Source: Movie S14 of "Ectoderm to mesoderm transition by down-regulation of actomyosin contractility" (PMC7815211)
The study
The authors compare ectoderm and mesoderm from Xenopus early gastrulas, as single cells, small groups and tissue explants, and test how Rho/Rock signalling and two of its regulators, Rnd1 and Shirin, affect their shape, adhesion and movement.

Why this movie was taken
It belongs to the tissue spreading assay. Embryos were injected dorsally at the 4-cell stage with a morpholino against Shirin (a RhoGAP, also called Dlc2/Stard13/ArhGAP37). Mesoderm was dissected from the dorsal lip at stage 10+, before involution, left about 45 min to heal and round up, then placed on fibronectin-coated glass. One explant is shown in a single panel: bright field (grey) merged with blue fluorescence, which is Hoechst-labelled nuclei according to the caption of a companion movie. 10x objective, one frame every 2.5 min; the printed clock (h:min:s) runs from 0 to 2:52:30. The scale bar length is not stated for the movie (100 µm in the related figure panels).

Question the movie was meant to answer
How do the outline of a Shirin-morpholino mesoderm explant and its nuclei change over about three hours on fibronectin?

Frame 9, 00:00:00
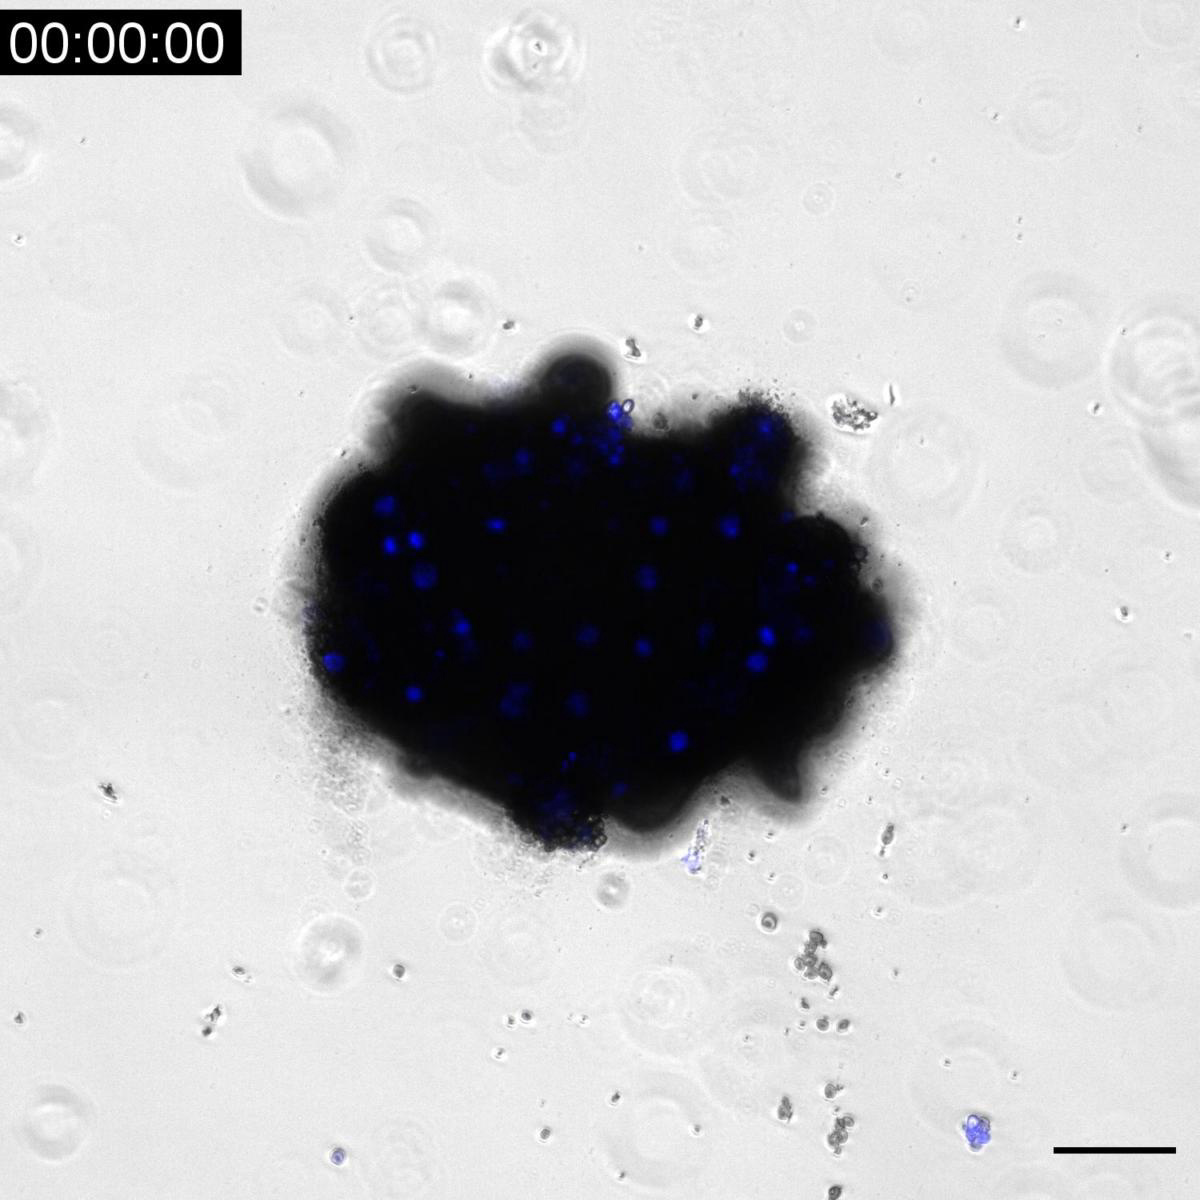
The explant is a compact mass of prospective dorsal mesoderm that has healed and rounded up but is not yet visibly spreading on the fibronectin. Its yolk-filled cells block transmitted light, so the tissue appears opaque. Hoechst therefore probably reports mainly nuclei near the glass: a few dozen are scattered across the explant, some sharp and some blurred, probably because they lie at different depths.

In the embryo, these cells are about to involute and move over a fibronectin-containing matrix. Spreading pits integrin-based attachment and protrusion against cell-cell cohesion and actomyosin tension, which keep a tissue round. Rho, acting through Rock, promotes that tension. Shirin, as a RhoGAP, should switch Rho off, so its depletion is expected to leave cells more contractile. The assay asks whether such mesoderm can still flatten and disperse its nuclei, or stays rounded or contracts; without a control here, this movie cannot isolate Shirin's effect.

At present the margin is lobed, with blunt bulges and notches and no obvious sheet of flattened cells. The lobes may reflect incomplete rounding after dissection or uneven surface tension. Granular material and small fluorescent clusters along the edge are probably yolk and remnants of damaged cells, so they should not be counted as migrating mesoderm.

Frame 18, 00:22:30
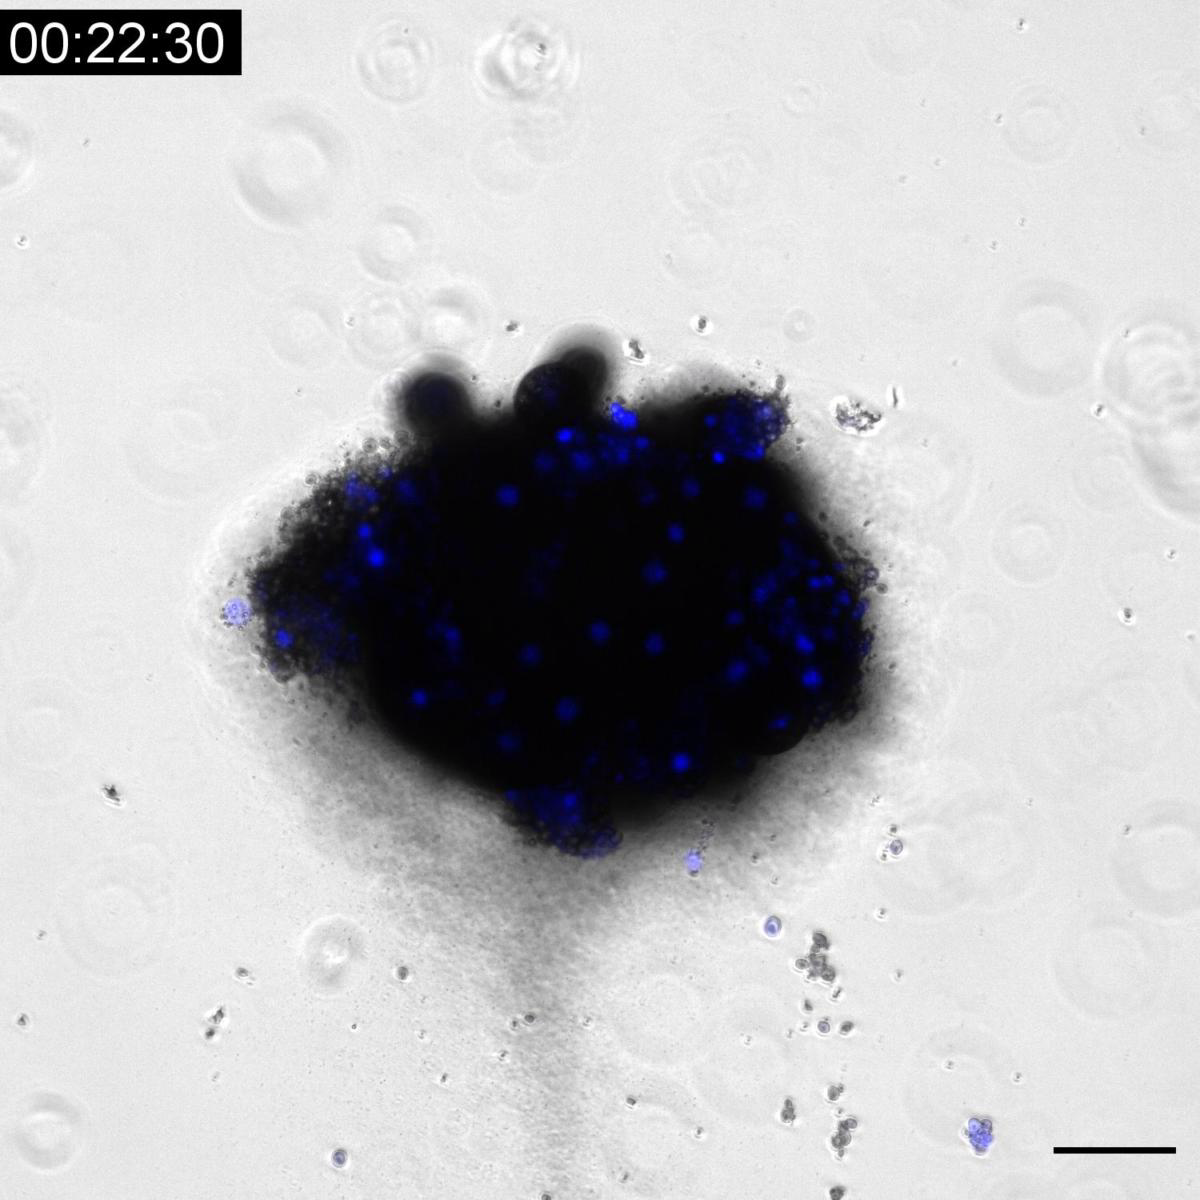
The explant is starting to flatten at its two ends rather than spreading all round, and some of its cells appear to be breaking down. Nuclei near each end have moved outward by about one cell diameter, judged by nuclear spacing, while central nuclei have barely shifted. Only one end's outline advances: by about 15 minutes it becomes a thin, granular point, reaching roughly half a scale bar outward by 22:30. At the opposite end the nuclei move mainly in the first 10 minutes, but the outline then draws in slightly as its lobes and the notch beside them merge into a smoother edge. Adhesion to fibronectin could draw cells out this way, but collapse of damaged cells would look similar.

Along one side, two lobes have tightened into balls, as expected if local cortical tension outweighs adhesion, though wild-type tissue could also do this. Along the opposite side a faint granular haze, present from the start, thickens from about 7 minutes and drifts off as a narrow plume. It contains no obvious nuclei, so it is probably yolk and cytoplasm from lysed cells, carried by the medium, rather than a migrating sheet.

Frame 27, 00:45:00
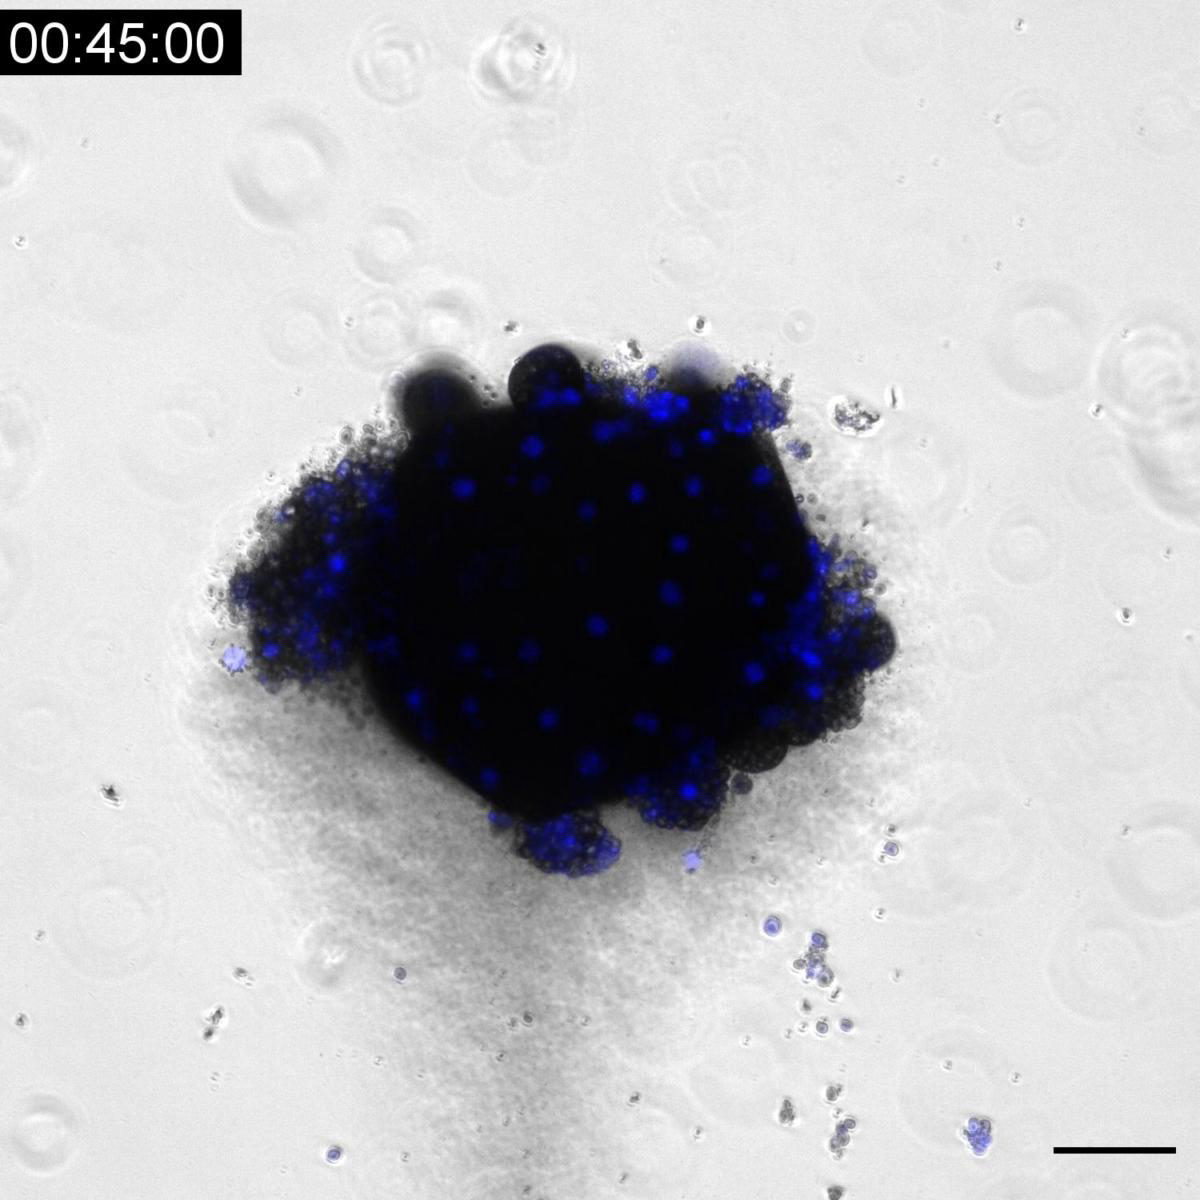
The explant is separating into a cohesive core and a fraying rim rather than advancing as a sheet. The core keeps a sharp, partly straight margin, and its well-spaced nuclei mark cells that are still holding together. Central nuclei barely move, but several farther out shift outward by up to about a cell diameter, so the underside is probably flattening slightly onto fibronectin without the core's outline expanding.

At both ends and on the plume side, cells have become loose, granular clusters, with a new one emerging by about 35 minutes; smaller Hoechst-bright patches also line the flank opposite the plume. Their brighter, crowded Hoechst signal could mean dye-permeable dying cells, released DNA, or simply thinner tissue. The earlier advance of the pointed end therefore now looks more like breakdown than adhesive spreading.

Rounded lobes persist, and another bulges from one end by 45 minutes, consistent with high cortical tension. Excess Rho activity after Shirin loss could contribute, but dissection damage or morpholino toxicity could also shed cells. The debris plume is broadening, so lysis probably continues.

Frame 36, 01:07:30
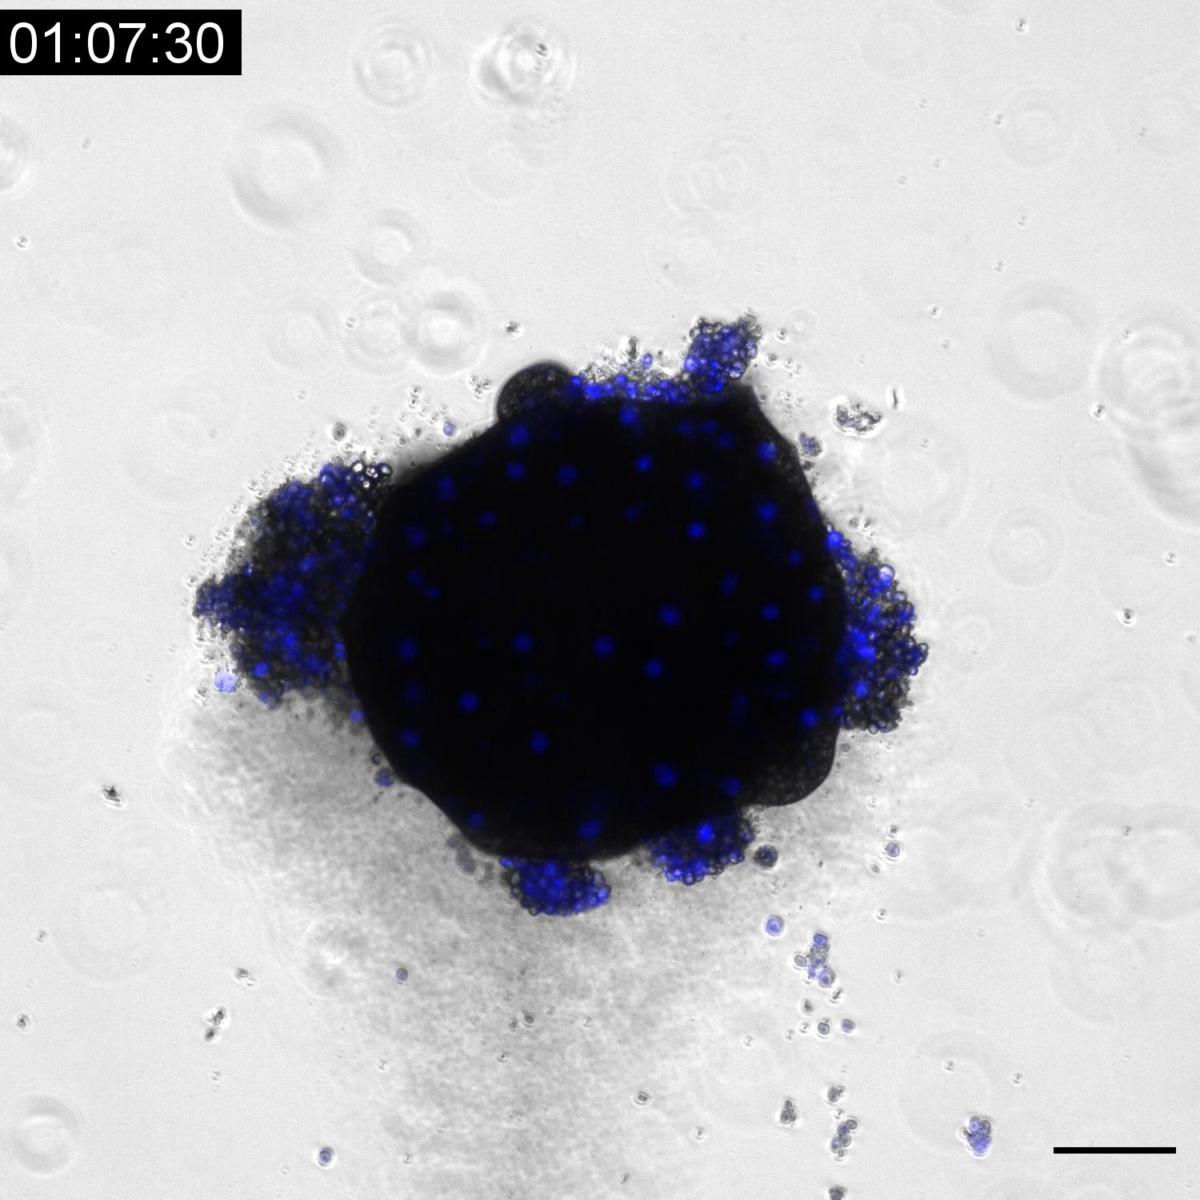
The cohesive core has begun to spread, widening by roughly an eighth as cells flatten on the fibronectin. Central nuclei shift little, while many farther out move outward, and more become visible near the margin, probably as cells settle within focus of the glass. Intact mesoderm is therefore dispersing, if slowly, so the earlier emphasis on breakdown was too strong.

Several edge cells also relax. One rounded lobe merges into the core by about an hour, and another broadens against the margin until its yolk granules show through, suggesting that adhesion and cohesion now overcome local cortical tension. A thin, translucent border forms along one flank, possibly a lamella. Shirin loss, if the knockdown is effective, has not blocked spreading here.

Other cells still fail: a lobe at one end crumbles into granules. The granular clusters mostly ride outward with the advancing core, apparently pushed rather than crawling. The debris plume thins slightly, so lysis may be slowing.

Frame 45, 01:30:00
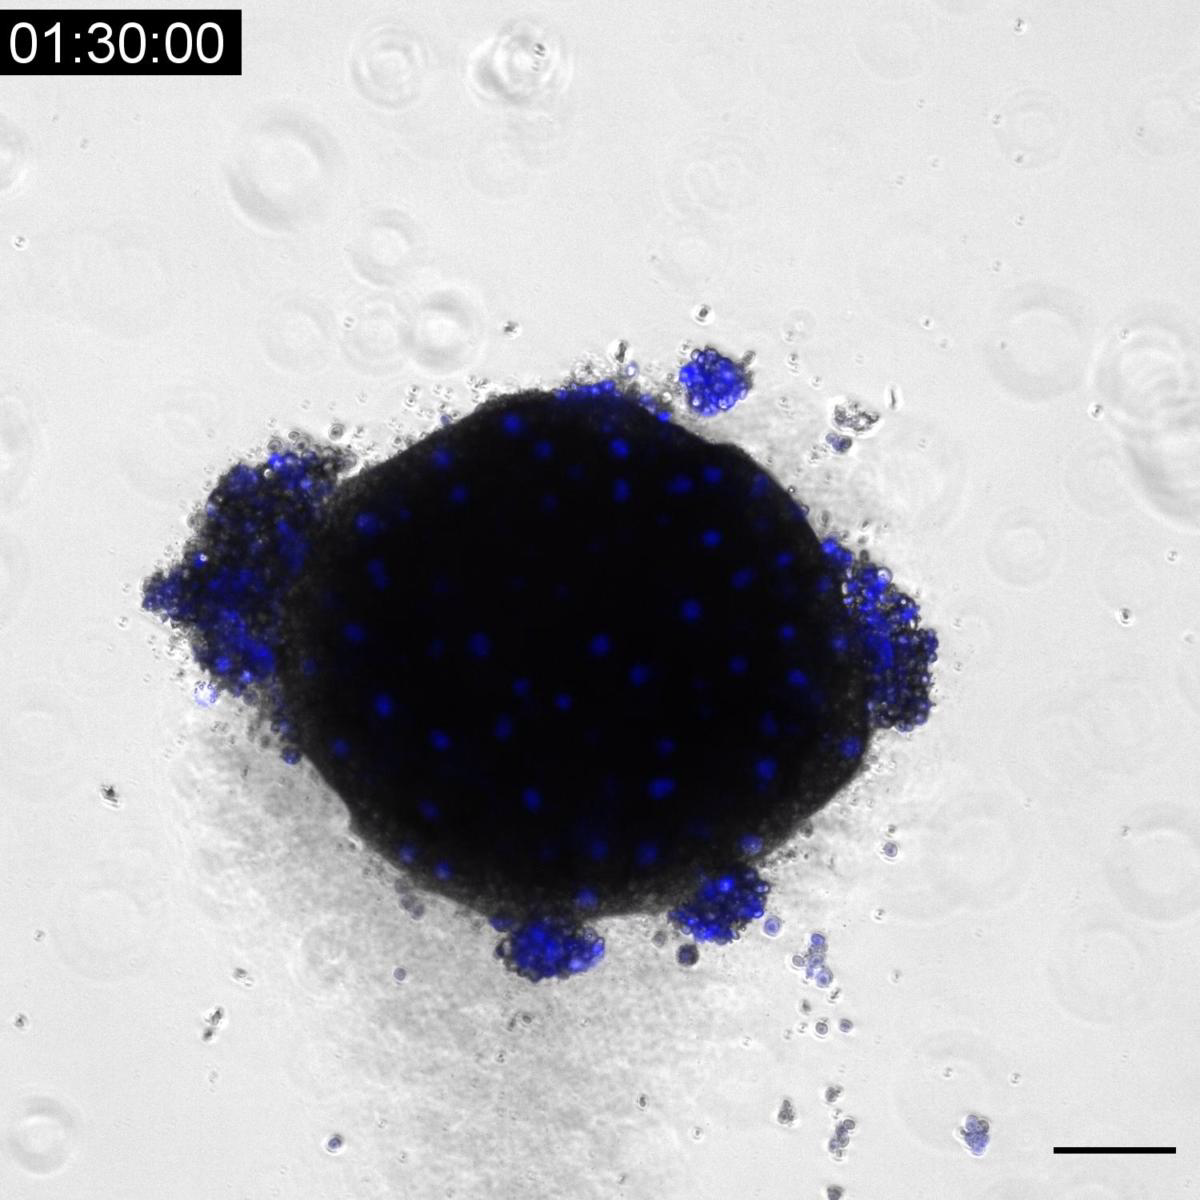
The cohesive mesoderm keeps spreading, mainly toward the largest granular cluster and the plume side. Its length and width each grow by roughly an eighth, much as in the previous interval, adding about a quarter to its area. The most central nucleus stays put while others move outward, farther the nearer they lie to the advancing edge, so the whole underside appears to be stretching rather than just the rim. A few faint nuclei sharpen between the separating central ones, probably as deeper cells settle or intercalate toward the glass.

Both remaining rounded lobes merge into the core by about 1:20, and yolk granules show through a thinning margin, as expected if adhesion outweighs cortical tension. Any extra Rho activity after Shirin knockdown is not holding this tissue round.

One corner spreads and then snaps back. By 1:20 it flattens into a thin, granular flap with a nucleus inside. Between 1:27:30 and 1:30 the flap is lost and a taut, dark edge replaces it, with nearby nuclei displaced inward. Its adhesions probably gave way under tension, and haze outside suggests that some cells also tore. The granular clusters beside the advancing edges are again mostly displaced outward, while the plume persists.

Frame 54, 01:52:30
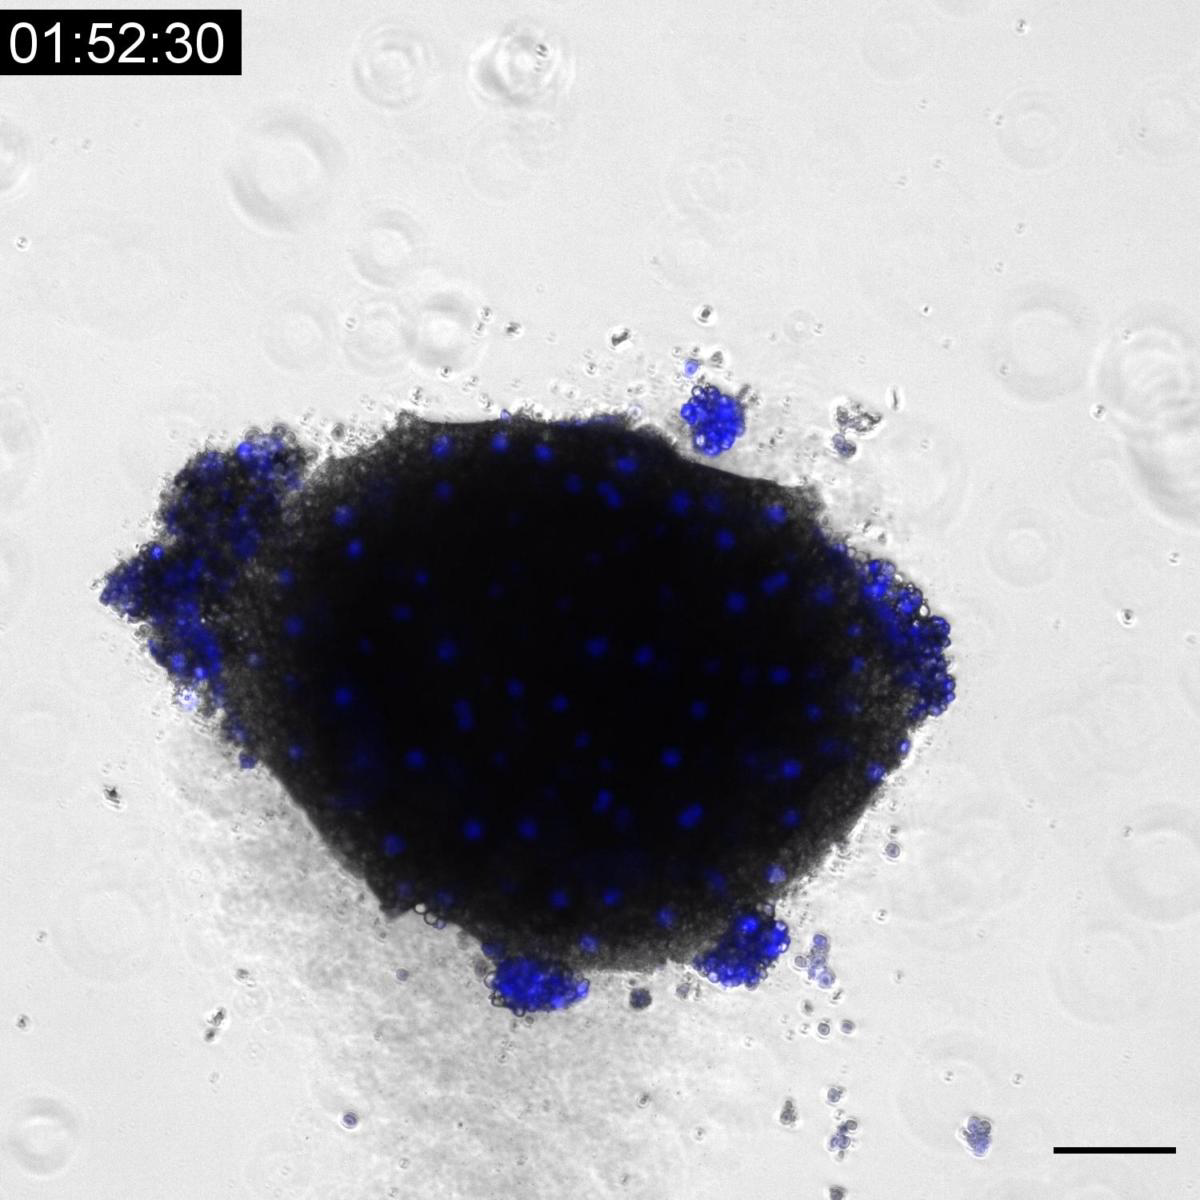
The mesoderm is still spreading, but its edge now alternates between advance and abrupt retraction. The core lengthens by roughly an eighth between its two end clusters, and nuclei toward both ends move apart while central ones shift less. The rim thins enough to show yolk granules, probably as marginal cells flatten on fibronectin.

From 1:35, pointed corners appear with straight or inward-curved edges between them, as expected of contractile tissue anchored at discrete adhesions. A gap opens beside one end cluster at 1:37:30, then closes as the margin re-advances. The side opposite the plume creeps outward until 1:45, then recoils by about a cell diameter before the next frame at 1:47:30. Nuclei behind it jump inward, and those toward one end are carried farther out, so part of the lengthening is elastic rather than crawling. A thin film of haze is left outside the edge. Adhesions there probably gave way under actomyosin tension, with some cells torn. Excess Rho activity could favour this, but the study's control mesoderm explant also snaps back within one frame while spreading, so recoil is not a sign of the knockdown.

The apparently detached cluster follows that edge both ways, so it is probably tethered.

